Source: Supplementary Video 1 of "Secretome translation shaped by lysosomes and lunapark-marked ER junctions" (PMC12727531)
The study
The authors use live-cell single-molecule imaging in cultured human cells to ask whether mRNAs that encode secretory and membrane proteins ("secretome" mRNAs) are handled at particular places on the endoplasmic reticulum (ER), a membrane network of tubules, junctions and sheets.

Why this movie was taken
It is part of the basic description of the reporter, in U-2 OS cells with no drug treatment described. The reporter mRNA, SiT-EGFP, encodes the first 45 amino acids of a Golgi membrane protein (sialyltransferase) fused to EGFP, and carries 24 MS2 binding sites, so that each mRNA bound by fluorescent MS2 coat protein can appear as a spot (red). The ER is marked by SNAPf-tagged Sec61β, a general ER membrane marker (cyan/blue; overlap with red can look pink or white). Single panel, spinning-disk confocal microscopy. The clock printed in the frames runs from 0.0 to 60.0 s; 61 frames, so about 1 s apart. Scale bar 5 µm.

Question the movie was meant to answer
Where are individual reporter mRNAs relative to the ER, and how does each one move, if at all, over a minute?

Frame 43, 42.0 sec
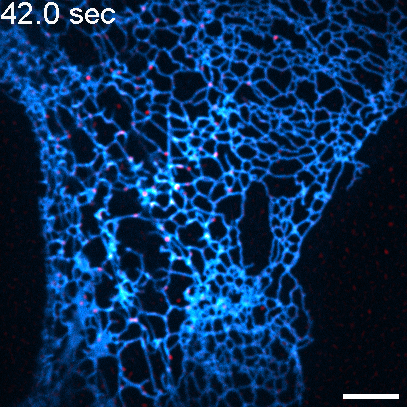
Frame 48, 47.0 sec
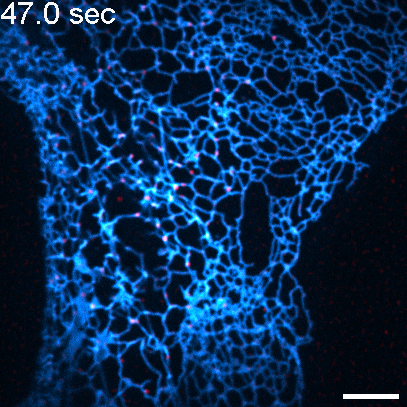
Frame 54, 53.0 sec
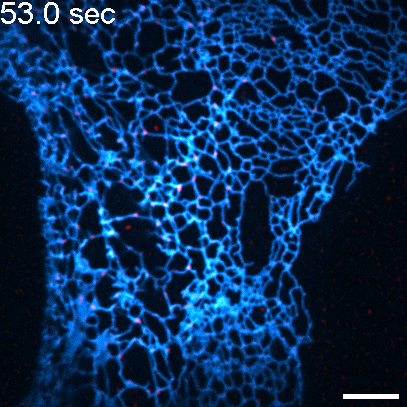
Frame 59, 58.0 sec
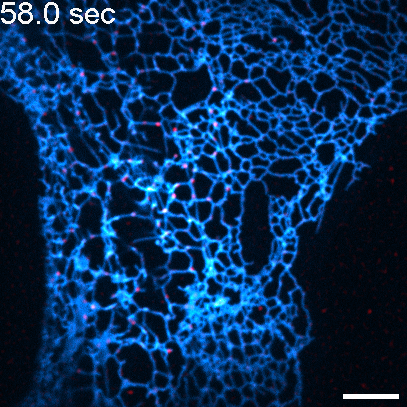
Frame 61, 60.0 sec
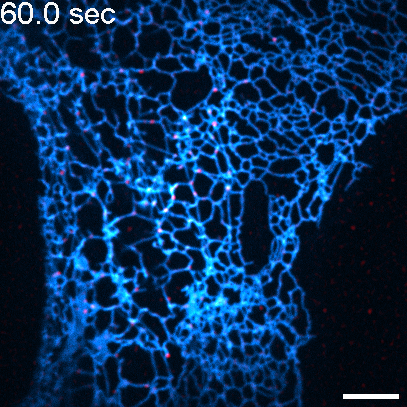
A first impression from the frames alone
One message may pass from a collapsing strand to another tubule, then move back and forth along it. Seen: a bright mRNA lies on the straight strand at 46–49 s, shifts left in small steps to 53–54 s as the strand becomes a polygon, then moves about 0.9 µm right by 58 s and about 0.6 µm back by 59 s on a tubule joined at both ends. A fainter signal on that tubule barely moves late on. The steps are compatible with one molecule. Established: a translocon-bound polysome sits in a fluid membrane. Inference: a message could stay membrane-held while crossing a junction between tubules, so tethering would mean confinement to a one-dimensional network, not a fixed address. Identity is uncertain around 52–53 s because two signals are close together.

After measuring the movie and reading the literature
A fast message stays on shifting ER tubules
In one event in one cell, an mRNA signal moves from an ER strand through a junction onto another tubule and, after one doubtful link, back and forth on a tubule, at a speed the authors assign to messages that are not being translated, although translation was not imaged.

What cannot be settled comes first. Whether this message was being translated is untested, because the movie has no nascent-chain label. Whether it is one molecule is not proved: at 55 s its signal halves, and a bright spot lies within 0.61-0.75 µm of a random local ER position in 16-20% of draws. No other movie could test confinement to the network.

What is seen, in 1 event in 1 cell, is close to the first description, with corrections. At 46 s the spot lies beside the strand; the strand meets it at 47 s. It moves up the strand, reaches a junction at 50 s, is on a thin side tubule at 51-52 s and rests at a polygon corner at 53-54 s. After the weak 55 s frame a bright spot on the upper tubule moves 0.87 µm right by 58 s and 0.66 µm back at 59 s. The doubtful link is 55-56 s; the second signal at 52 s follows a separate, mostly off-ER path.

Confinement: 14 of 14 later positions are on ER at the threshold used, against 57% for random step directions; a nearby mover scores at its null. With stricter thresholds 13 and then 8 of 14 pass, since thin tubules are dim.

Speed: one-second MSD is 0.21 µm2 (95% 0.12-0.31), and 0.20 without the doubtful steps. The last four steps alone have an interval reaching 0.056, the cut-off. In the same window 0 of 10 nearby tracks and 0 of 31 overall are as fast, so general ER motion is a poor explanation, though 2 of 10 neighbours also pass the cut-off. The faint reference spot argues against tubule sliding but is weak.

By the source paper's criteria this is a non-translating message, and that paper already says such messages move rapidly along the ER and freely along its network, with fast tracks in Figs 1a and 3d. The reader's mechanism, a translocon-bound polysome crossing a junction, is not supported: translating puncta there are nearly immobile. Membrane confinement during the event is supported; tethering as such is untested.

What remains beyond the paper is one ambiguous example of passing a junction while the network rearranges. I claim nothing about other messages or cells. Low interest.

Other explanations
1. Two molecules joined at 55-56 s (about 30%). For: dimming at 55 s; local chance 16-20%; spots enter and leave focus. Against: no other spot >=35 within 1 µm of the 56 s position at 54 or 55 s; summed red about 3,400 before and 3,100 after. The 47-54 s half alone still shows strand to junction to side tubule.
2. Translocon-bound polysome in fluid membrane, the reader's mechanism (about 8%). For: no nascent-chain test; the classifier is imperfect. Against: speed about four times the cut-off; SunTag-positive puncta nearly immobile.
3. Mainly passive carriage by moving ER (about 7%). For: visible at 46-47 s and 55-56 s; 2 of 10 neighbours above the cut-off. Against: 0 of 10 neighbours as fast; change in spacing from the faint spot, itself weak evidence.

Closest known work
Nearest, opened: PMC12727531 (source). Same: fast movement of non-translating SiT and cytERM mRNAs along ER. Left as new: only one example of passage through a junction during remodelling, with one doubtful link.
PMC9217131 (opened in passages): single MS2 mRNAs tracked against ER at 20 Hz; ER-associated Gaussia mRNAs have low mobility (cut-off D<0.06 µm2/s) and recruitment to ER is filmed; no tubule-to-tubule passage in the passages read.
PMC4764586 (opened in passages): translating beta-actin mRNAs slower, puromycin speeds them; not on ER.
PMC3362647 (listing only): ribosome-independent ER retention of mRNAs through p180, a possible tether.
PMC8355327 (listing only): ER tubule dynamics.

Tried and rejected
On-ER test in Videos 2 and 3: slow control spots scored 43% above local background v 46% nearby, so it failed its positive control; all its results, including the puromycin one (31% v 40%) and the control fast class (73% v 40%), are discarded. Pooled mobile tracks in the main movie: 27 of 105 above the cut-off; 25 of 27 more on ER than their null (91% v 74% mean), 15 of 27 always on ER, but linking is only moderately specific (81% real v 49% shuffled), so these contain mislinks and I do not rest on them. Three of them were viewed: 1 resembles the event (21-36 s), 1 stays near one junction, 1 hops between neighbouring spots. Repeated frames excluded.

